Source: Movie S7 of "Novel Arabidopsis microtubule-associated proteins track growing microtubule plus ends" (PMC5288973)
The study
The authors examine two related Arabidopsis thaliana microtubule-associated proteins, GPT1 and GPT2, asking where they sit on microtubules in living cells and whether other microtubule proteins are needed for this.

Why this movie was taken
It shows interphase epidermal cells of an spr1 null mutant, which lacks SPIRAL1 (SPR1), a plant-specific microtubule-localised protein. Magenta is mCherry-TUB6 (a β-tubulin), labelling cortical microtubules; green is GPT2-GFP, expressed from the GPT2 regulatory region; overlap looks white. Single merged panel, spinning-disk confocal. The methods give 2 s intervals for interphase cells; no clock is printed. The two colours were taken one after the other (usually mCherry 0.2 s, then GFP 0.5 s), so moving signals may be slightly offset. Scale bar 5 µm. The movie caption says root epidermis, but the legend of the matching figure says cotyledon epidermis, so the organ is uncertain.

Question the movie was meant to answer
In cells without SPR1, where is GPT2-GFP found relative to the cortical microtubules, and how does its distribution change over time?

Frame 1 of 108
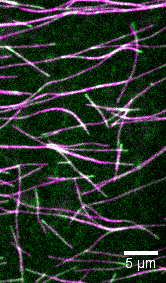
This is the cortical microtubule array of interphase epidermal cells, a mostly single-layered network held against the plasma membrane. In plant cells generally, these αβ-tubulin polymers grow and shrink mainly at their plus ends, lose subunits more slowly at their minus ends, and bundle when they meet at shallow angles; the array guides cellulose synthase and so helps set the direction of cell expansion. SPR1 normally binds these microtubules, is enriched at growing plus ends and affects their dynamics. With SPR1 absent, the experiment asks whether GPT2 still reaches the lattice and the ends.

In this frame, GPT2 is already on the microtubules: it overlaps mCherry-TUB6 along most filaments, unevenly, so SPR1 is not needed for at least some lattice binding. Many microtubules run roughly parallel, some merging into bundles, while steeply crossing ones show the array is not uniformly aligned. At several free ends, including the tip of a steep microtubule crossing the upper array, GPT2 is strong relative to tubulin; other ends lack this enrichment. The enriched ends are probably growing plus ends, but one frame cannot show polarity or growth. Sequential exposure could shift a moving tip slightly, though probably by too little to explain patches this long.

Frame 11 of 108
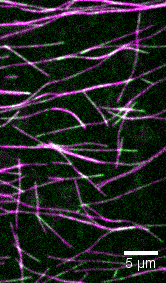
The array is turning over end by end, and the growth supports the earlier guess: ends with strong GPT2 in the first frame are mostly growing. Over about 20 s, the steep upper microtubule extends roughly 1.6 µm, almost to the bundle above it, and two central microtubules with GPT2-rich tips advance about 1.5 µm each, near 4–5 µm/min, a rate typical of plant plus ends. Tip enrichment rises and falls while growth continues, so GPT2 probably exchanges at the ends rather than forming a fixed cap.

A short steep microtubule below lies along a longer one for most of its length. Its GPT2-rich upper end gains polymer, while the lower ends of the pair retreat by nearly 2 µm or more, in steps of a few seconds. Treadmilling of the short one could give this, but the overlap hides which lower end belongs to which microtubule. The curved microtubule's end also retracts, without a GPT2 patch. A new short microtubule grows from the side of another, where GPT2 was already bright, possibly by branching nucleation. Without SPR1, GPT2 thus still follows growing ends as well as the lattice.

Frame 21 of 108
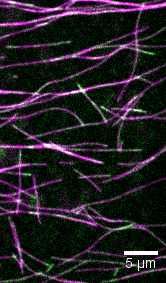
Disassembly now removes whole stretches of the array while GPT2-rich ends keep growing elsewhere. The long diagonal below the bright central bundle proves to be two overlapping microtubules. A GPT2-rich end had already been advancing along it, at about 4–5 µm/min, with roughly twice the tubulin behind it. At about 24 s the older partner vanishes within a few seconds, opening an apparent break beside a crossover and halving the tubulin below. The newer end keeps advancing at its old pace while its opposite end shortens. The gap therefore need not be a cut by katanin, although severing is known at crossovers in plant cells.

Another diagonal in the upper left, nearly 8 µm long, disappears within about 8 s, much faster than any growth here. The curved arc dims in tubulin as the loss spreads along it from its left side, while its free end hardly moves, so one member of a bundle probably depolymerised. GPT2 on the lattice therefore does not prevent shrinkage, and most shrinking ends lack its enrichment. By contrast, a microtubule that had stopped at a bundle now crosses it by about 1.2 µm, led by a GPT2-rich tip.

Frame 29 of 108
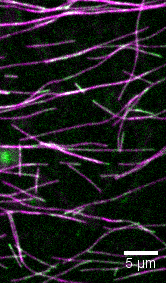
Rapid loss at one end now outpaces growth at the other, so several microtubules turn over almost completely. In about 16 s, the two steep microtubules below the central bundle each lose about 4–6 µm from their lower ends, while their upper ends gain about 1 µm or slightly more. The curved arc loses a similar length from its free end, and the short steep microtubule crossing the bundle above shrinks to a GPT2-rich stub of about 2 µm. The retreating ends carry no lasting GPT2 enrichment.

For the steep pair, loss near 20 µm/min matches plus-end shrinkage in wild-type Arabidopsis epidermis (about 19 µm/min) and far exceeds minus-end loss there (about 1.4 µm/min; PMC5443160). Yet their opposite ends are the ones growing with GPT2. Either these minus ends are unusually unstable, or some strands held antiparallel microtubules and a hidden plus end underwent catastrophe.

Elsewhere, GPT2-rich tips keep advancing 1–1.6 µm. The surviving diagonal's upper end reaches a short microtubule, still growing steadily as a plus end would. A diffuse GFP-channel body, probably an organelle or cytoplasm passing beneath the cortex, enters beside the steep pair without following any microtubule.

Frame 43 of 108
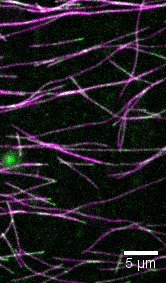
Growing plus ends keep recruiting GPT2 while their opposite ends shorten, so single microtubules migrate across the cortex. The isolated upper-left microtubule shows this most simply: one end gains about 1.2 µm and develops a bright GPT2 tip, while the other loses about 0.5 µm. Other GPT2-rich ends advance 2–3 µm in about 28 s, near 5 µm/min.

Collisions have different outcomes. One GPT2-led end crosses a short steep microtubule and keeps growing. That steep microtubule's own upper end reaches a transverse neighbour and stalls, then shortens within about 4 s as its lower end also retracts, leaving a stub. Collision-induced catastrophe could explain the upper loss, but not the lower. The steep microtubule above loses about 2 µm from its lower end in a short burst, then nearly pauses, so loss there is episodic rather than steady treadmilling.

The diffuse GFP-channel body lingers, shifting less than 1 µm, so "passing" was too strong; it may be a tethered or slow organelle.

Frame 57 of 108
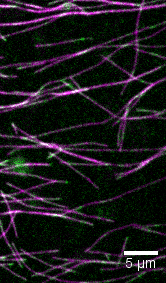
New microtubules add to the array while older ones keep migrating. Short GPT2-rich strands appear on the side of existing microtubules at three places: near the steep microtubule's crossover with a transverse neighbour, below the central bundle, and above it. Branching nucleation probably explains them, although an end emerging from a bundle could look the same.

That steep microtubule's upper end gains about 1.3 µm and reaches a diagonal's tip. Its lower end shortens, pauses near the crossover, then loses roughly 2 µm in 10 s, supporting episodic loss; contact with the neighbour may have briefly stabilised it. The short steep microtubule near the scale bar shows more balanced movement, gaining about 2.5 µm above and losing about 1.4 µm below, as in treadmilling.

Two leftward ends in the upper array extend more than 2 µm, opposite to the isolated microtubule beside them, so neighbours here have mixed polarity. On that isolated microtubule, the brightest GPT2 patch now lies behind a fainter leading tip, so enrichment does not always track the extreme end. GPT2 remains along the lattice throughout.

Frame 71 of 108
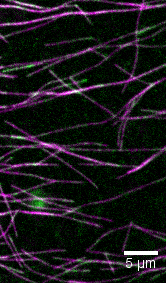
The array is being remodelled by collisions and probably by severing, while GPT2 stays on old lattice and new growth. The diagonal left of the long steep microtubule first extends its upper end to the bundle above, then breaks just below a crossover. The lower piece loses about 1.5 µm within roughly 4 s while the upper piece stays. Tubulin along it was even before the break, with no second growing tip, so katanin cutting is a good fit: the new plus end shrinks and the new minus end holds, as usually assumed for plant severing (PMC10095967). GPT2 on the lattice did not ensure rescue.

The three side strands keep elongating, supporting new growth there. The one below the central bundle meets a transverse microtubule, and GPT2 brightens there and then over about 1.5 µm of that neighbour, as if the growing tip had turned to follow it. The one above gains nearly 3 µm. The short steep microtubule treadmills about 2 µm until its upper end reaches the diagonal's bend and stalls.

The diffuse body jumps about 3 µm in 4 s across microtubules, then slows. That corrects "tethered or slow": probably a stop-and-go organelle moved by actin and myosin.

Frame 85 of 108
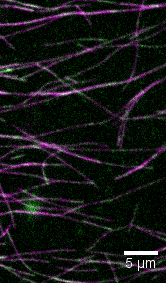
The same kind of encounter now ends in peeling away, crossing or merging, so a collision does not fix a microtubule's fate. The strand below the central bundle, whose tip seemed to follow the transverse microtubule, appears below it within about 4 s as a straight stretch of 1.6–2 µm and sweeps onto the next microtubule. That is near 30 µm/min, too fast for growth at the usual pace. A free end probably grew hidden along its neighbour, peeled off and swung, showing a stretch poorly anchored to the membrane. GPT2 then covers this new stretch strongly, and its tip continues along the next neighbour.

The microtubule near the scale bar crosses the diagonal's bend, so its earlier stall was only a pause. It gains nearly 3 µm above and loses about as much below, the clearest treadmilling so far. To the left, a tiny isolated microtubule advances about 1.6 µm, its rear following late.

The lower fragment from the recent break vanishes within about 10 s. Elsewhere, GPT2-rich ends advance 1.5–2 µm, some reaching neighbours. GPT2 persists along older lattice and on new growth without SPR1, though its tip enrichment often fades.

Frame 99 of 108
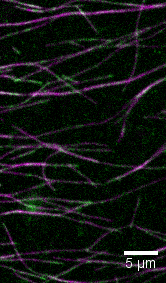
Fast disassembly again clears long stretches while slower, GPT2-led growth continues elsewhere. The thin transverse microtubule just below the central bundle loses about 7–8 µm from one end, mostly in the last 18 s, near 20 µm/min. The long diagonal that had reached the central bundle then loses nearly 4 µm within roughly 10 s, from the end that had been growing. Such speeds fit plus-end catastrophe, and neither retreating end shows lasting GPT2 enrichment.

By contrast, a GPT2-rich tip in the left upper array advances about 2.5 µm in 28 s, near 5 µm/min. Its GPT2 dims and then brightens as it grows, supporting exchange at the end. The swung strand below the central bundle also resumes growth and crosses its neighbour.

Treadmilling does not stay balanced. A short diagonal microtubule at the upper left, separate from the isolated one followed earlier, gains about 1 µm but loses at least twice that behind, mostly within about 8 s, leaving a short piece. Near the scale bar, the microtubule's rear retracts to the diagonal's bend and pauses, perhaps because contact stabilises it. The diffuse body stays put and dims about as much as the array, so bleaching or slight defocus explains it better than its departure.

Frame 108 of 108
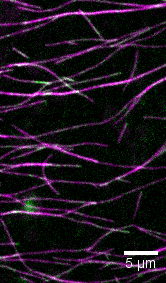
In the last 18 s, the array still pairs steady GPT2-led growth with rapid loss. The long steep microtubule loses about 6–7 µm from its upper end, mostly within 12 s, while its lower end stays fixed; a diagonal in the left upper array loses nearly 6 µm, and the thin transverse microtubule loses about 5 µm more. Plus-end catastrophe fits, and these ends keep no GPT2 patch. A gap opens in the curved microtubule at the right, leaving a 3 µm fragment. Tubulin in the fragment's region halves just before, and its GPT2-rich upper end was already visible, so a longer overlapping partner probably disassembled; severing is not needed.

The upper-left remnant gains about 1.2 µm without rear loss. The microtubule near the scale bar releases from the diagonal's bend, so that contact held its rear only briefly. The swung strand lets go of the central bundle while its tip still grows. One end slows at a crossover as GPT2 brightens behind its tip.

Near 200 s, tubulin signal rises by about 60% across the array within a few seconds, cytosolic GFP haze drops and the diffuse body flares, then fades. A focus or imaging change fits, not a gain of polymer or loss of GPT2.

Thus, without SPR1, GPT2 keeps decorating the lattice and transiently enriches at many growing ends.

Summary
The cortical array guides cellulose synthase by continually exchanging tubulin at microtubule ends while keeping an overall alignment. From 0 to 20 s, plus ends, many enriched in GPT2, grew at about 4–5 µm/min, and similar growth continued to 214 s. Shrinkage was faster: whole strands disappeared by 40 s, and losses near 20 µm/min followed by 56 s. The long steep microtubule shows both behaviours. Its upper end grew to the bundle by 40 s, its lower end slowly lost about 2 µm, then the upper end lost 6–7 µm late in the movie, consistent with plus-end catastrophe.

New strands appeared on existing microtubules, clearest at 112 s, probably by branching nucleation. Only the break at about 140 s fits severing well. Gaps at about 24 s and 212 s are better explained by loss of an overlapping partner, because a GPT2-rich end was already present and tubulin halved. Collisions led to crossing, pausing, peeling or shrinkage. The microtubule near the scale bar treadmilled over 6 µm between 112 and 214 s at nearly constant length. Most long bundles persisted, so the array kept its main alignment.

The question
Without SPR1, GPT2-GFP lies along most cortical microtubules, unevenly, and concentrates at many growing ends. The lattice signal persists throughout. Tip enrichment moves with growth, fades and returns, and is mostly absent from retreating ends. Frame 1 shows the localisation; frames 11, 21, 43 and 99 link it to growth; frames 29 and 108 show loss without lasting enrichment. Both labels dim together until about 198 s, with no fall in GPT2 relative to tubulin. The lower ratio in the last frames comes from an abrupt rise in tubulin signal across the field, probably a focus or imaging change.

The movie clearly answers where GPT2 goes, and only partly how it changes. It shows SPR1 is not essential for either localisation. The wild-type cotyledon movie from the same paper shows a similar pattern of lattice label and GPT2-rich growing tips, but its unknown display scaling prevents comparing amounts.

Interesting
1. Some trailing ends shorten unusually fast. The microtubule near the scale bar moved at almost 4 µm/min, whereas wild-type minus ends in Arabidopsis epidermis shrank at about 1.4 µm/min (PMC5443160). Losing SPR1 might destabilise minus ends, but one trailing end in the wild-type movie also lost over 2 µm in about 24 s, if its frame interval is the same. Confidence in the movement is high, in the cause very low. Test: kymographs in wild type, *spr1* and rescued plants, with an EB1 marker for polarity.

2. GPT2 enrichment fluctuates during growth, and at 112 s the brightest patch lay behind the leading tip. GPT2 may recognise a transient lattice state near the end rather than the extreme tip. Moderate confidence; sequential exposure and unresolved bundles could contribute. Test: simultaneous GPT2/EB1 imaging and FRAP, then purified GPT2 on dynamic microtubules.

3. Along one diagonal and one curved strand, a GPT2-rich end persisted beside an older partner that rapidly disassembled, so neighbours in one bundle had opposite fates. GPT2 may favour the younger end or simply mark its growth. Low confidence, with two cases. Test: track bundle partners with and without GPT1/GPT2, and use a katanin mutant to see which apparent breaks persist.

